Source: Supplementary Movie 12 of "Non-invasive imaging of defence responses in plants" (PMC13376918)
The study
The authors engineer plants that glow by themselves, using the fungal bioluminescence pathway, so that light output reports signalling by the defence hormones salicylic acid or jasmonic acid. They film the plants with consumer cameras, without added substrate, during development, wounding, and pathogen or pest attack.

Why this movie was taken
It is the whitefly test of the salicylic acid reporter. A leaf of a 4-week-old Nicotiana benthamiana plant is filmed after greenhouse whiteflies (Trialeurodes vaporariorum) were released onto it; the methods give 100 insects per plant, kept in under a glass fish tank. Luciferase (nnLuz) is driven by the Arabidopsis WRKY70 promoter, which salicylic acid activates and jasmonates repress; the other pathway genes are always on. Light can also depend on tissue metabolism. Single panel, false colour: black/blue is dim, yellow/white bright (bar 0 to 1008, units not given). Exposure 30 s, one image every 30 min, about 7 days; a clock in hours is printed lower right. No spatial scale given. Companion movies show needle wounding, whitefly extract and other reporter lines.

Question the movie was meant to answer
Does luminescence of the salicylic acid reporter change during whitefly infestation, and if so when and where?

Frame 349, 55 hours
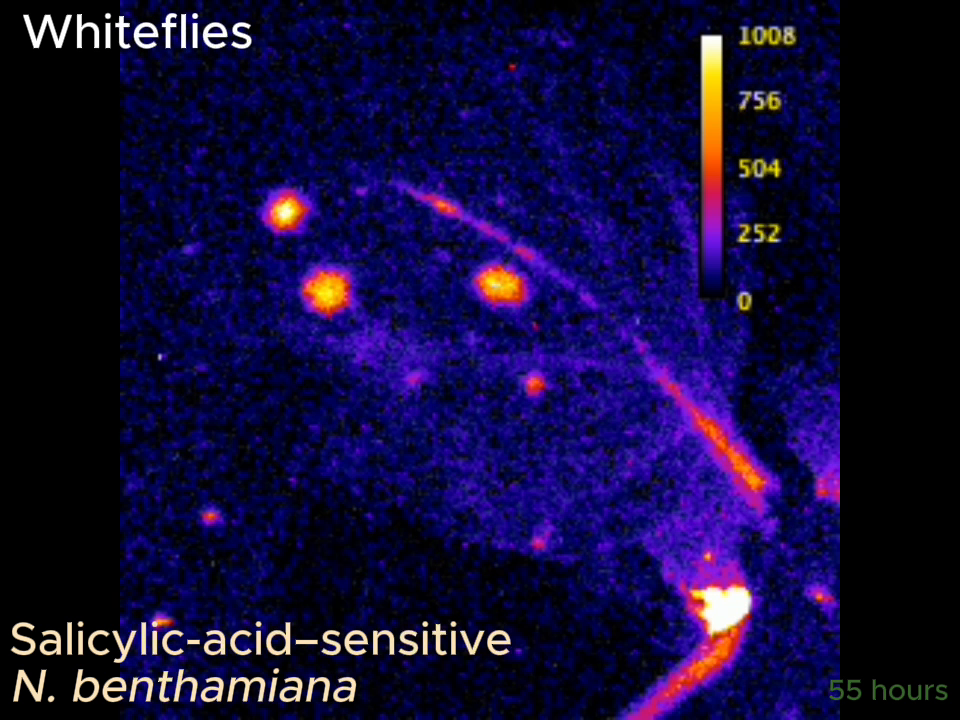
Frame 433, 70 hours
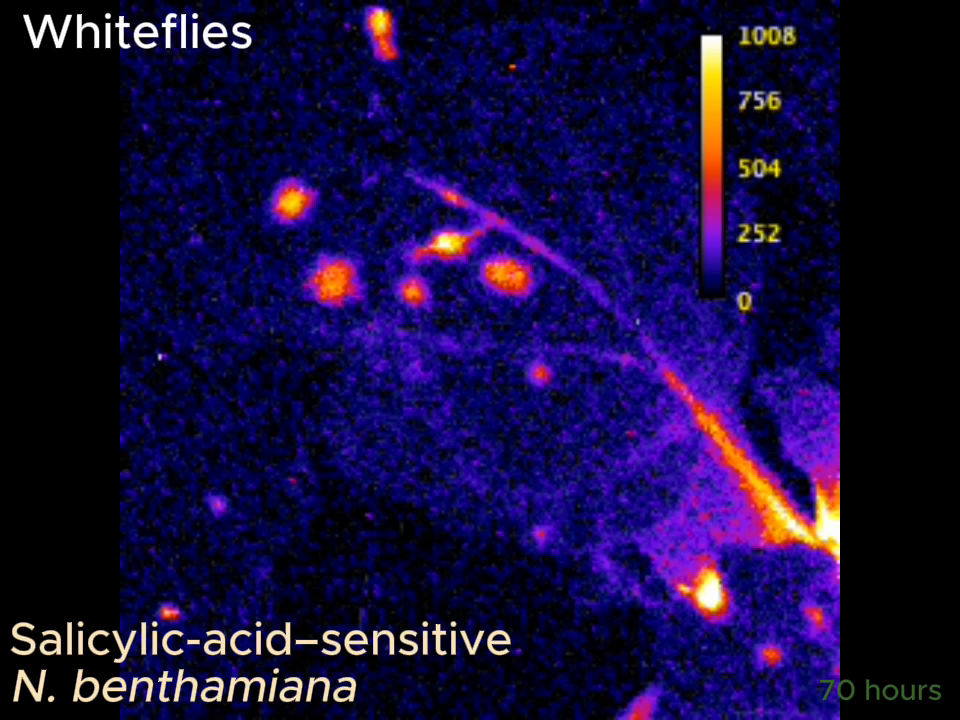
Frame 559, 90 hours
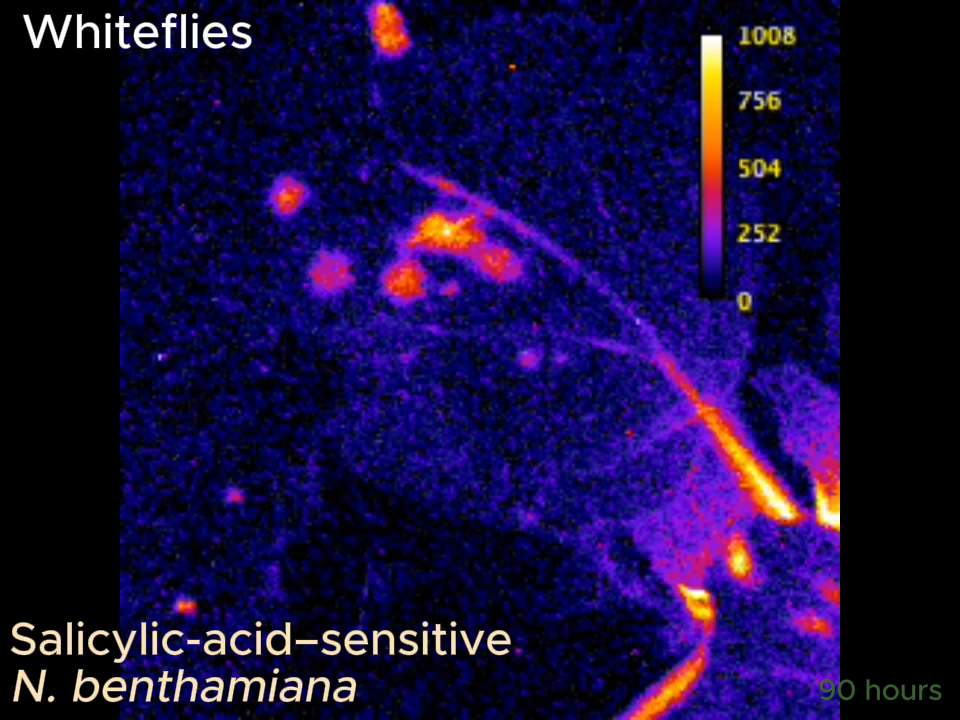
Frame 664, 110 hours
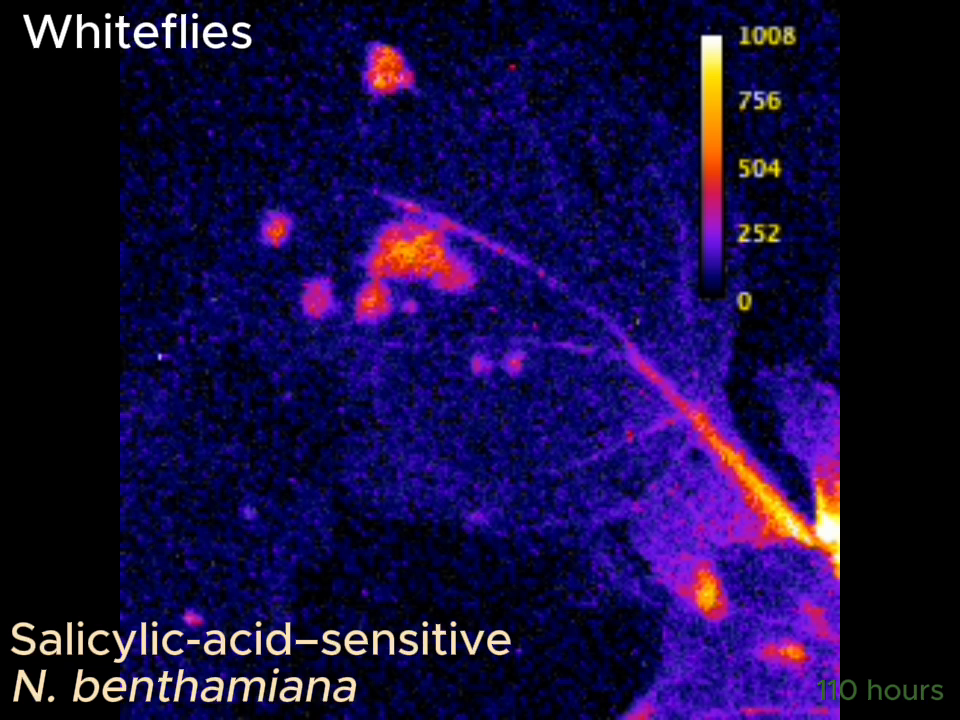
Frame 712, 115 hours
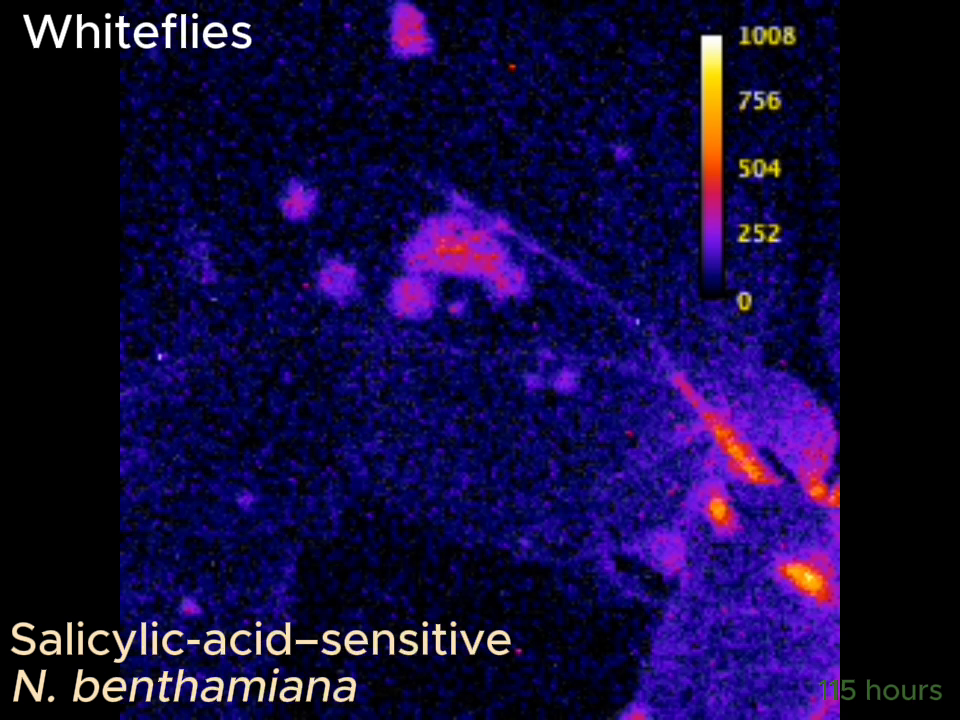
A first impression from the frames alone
A vein-shaped response widens sideways into a broad patch, then stops. Seen: from about 60 h a faint point becomes a streak along a side vein, then its flanks brighten between about 75 and 90 h while the centre remains bright; by 105-110 h it is a broad patch whose edge barely advances. Earlier foci were rounded. Inference: a signal first follows vascular cells, then recruits neighbouring mesophyll over about a day, with a limited range. Multiple insects along the vein, microbial growth or leaf tilt could also widen it.

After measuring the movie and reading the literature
Glowing vein streak widens in steps
On one leaf exposed to whiteflies, a glowing streak on a small vein widened into a broad patch after a pause, and at least one of its three new flanks lit up from its own separate centre rather than as a steady outward spread from the vein.

What could not be tested comes first: insects are not visible, so nothing here shows what starts each bright spot. There is one patch, in one movie.

A Nicotiana benthamiana leaf with a salicylic-acid-responsive luciferase was filmed for seven days with whiteflies. The first reader saw a vein streak widen into a patch and stop, and proposed a signal that follows the vein and then recruits mesophyll.

The sequence is real. In 336 distinct half-hourly images of the registered leaf, a round spot on the side vein is half risen at 64 h. Both arms along the vein follow by about 70 h. Width across the vein stays at 19-21 px from 71 to 80 h, then reaches 32 px at 92 h and 46 px at 107 h. Area and summed light roughly double by 108 h, then fall. Neighbouring spots keep their distances to 88 h, so tilt does not explain the first widening. The leaf foreshortens later, so the apparent stop is not secure.

The interpretation holds in part. Vein first, flanks later is the right order. The flanks brighten in three episodes, and 1 of 3 has a demonstrated separate centre: the south-east one begins 28 px from the original centre at 87.7 h, before points nearer it (89.5 h) and farther out (90.8 h); pixel noise does not reverse this. The north episode is contiguous with the streak and moves outward, as the reader's model predicts. The third was not tested and overlaps the foreshortening. A neighbouring spot fills in about 3 h and stops, so overlapping units are a simple account, at about 50%.

Counter-evidence comes from the extract movie, on a leaf pricked once. Three of seven measured spots enlarged, and one of those first appeared at 38 h. Spread and a late separate onset can therefore occur without known feeding. Its two on-vein spots did not become broad patches by a fixed threshold, although one widened at half maximum as it faded. The needle, jasmonate and constitutive movies show no comparable patch by eye; automatic counts were not usable.

The paper shows this leaf at 0, 20 and 80 h, before the widening, and the day-7 patch without comment. Supplementary Figs. 12, 13 and 20 were not opened as images. Bounded salicylic acid zones, vascular confinement and very local aphid-feeding signals are known. What remains new is the timing of one patch. Imaging insects in the same view would separate new feeding sites from break-out from the vein.

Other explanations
(a) One signal follows the vein, then recruits mesophyll with limited range: 35%. For: the contiguous north flank (86 to 90 h over 12 px); the 6 h delay along the vein; slow enlargement in the extract leaf without repeated treatment: tip spot fixed-threshold area 565 to 931 px (26-56 h), mid-blade 606 to 872 (26-36 h), late midrib-side spot 290 to 898 (36-46 h, box includes midrib). Half-maximum areas there rise more (440 to 865, 401 to 958 px at 26-51 h) but are inflated as peaks fade. Against: the pause and the detached south-east centre. The two on-vein extract spots did not become broad patches by fixed threshold (459 to 308 px for one), although that spot's half-maximum area rose from 108 to 226 px as it faded.
(b) A late signal in unresolved minor veins surfacing at separate points: 8%. Also predicts a detached centre; untestable at this resolution.
(c) Microbes, honeydew or cell death: under 5%, no test available.
(d) Tilt, focus, saturation or display: under 3% for the 84-92 h step; distances steady to 88 h, summed light rises while other spots fade. Not excluded for the shape after 92 h.
(e) General metabolism or luciferin: no comparable patch by eye in the 35S whitefly movie, but that is a different leaf on a 16-fold wider display scale.

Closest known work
Nearest opened: PMC13376918 (source, opened): same leaf, reports local spots. Left as new: the timing of one patch (vein first, pause, stepwise flanks, one detached centre).
PMC13491305 (opened, passages): review of Betsuyaku 2018 and later imaging; SA-responsive cells confined to a narrow zone beside bacterial infection. Same bounded SA zone; differs in agent and species, no stepwise patch. Betsuyaku 2018 itself not opened.
PMC12066115 (opened, passages): SA reporters confined to vascular cells next to Fusarium in roots; differs in organ and agent.
PMC5614317 (opened, passages): aphid feeding gives a highly local calcium rise within minutes; differs in signal and time scale.
PMC4575101 and PMC4303718 (search openings only): whitefly-raised SA in tobacco without imaging; SA conjugate in honeydew.

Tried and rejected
Leaf foreshortening as the cause of the first widening (it narrows, and starts after 88 h). Saturation or colour-scale blooming (profile peak 216 or lower while widening). Repeated frames (336 unique images kept). A single steady front for the south-east flank; not rejected for the north flank. Blob counts across movies: the detector also counted hot pixels, veins and edges (5 to 24 'blobs' in the JA and 35S movies), so it failed as a control and absence there rests on viewing. Possible daily clustering of spot onsets: too few spots, not pursued.

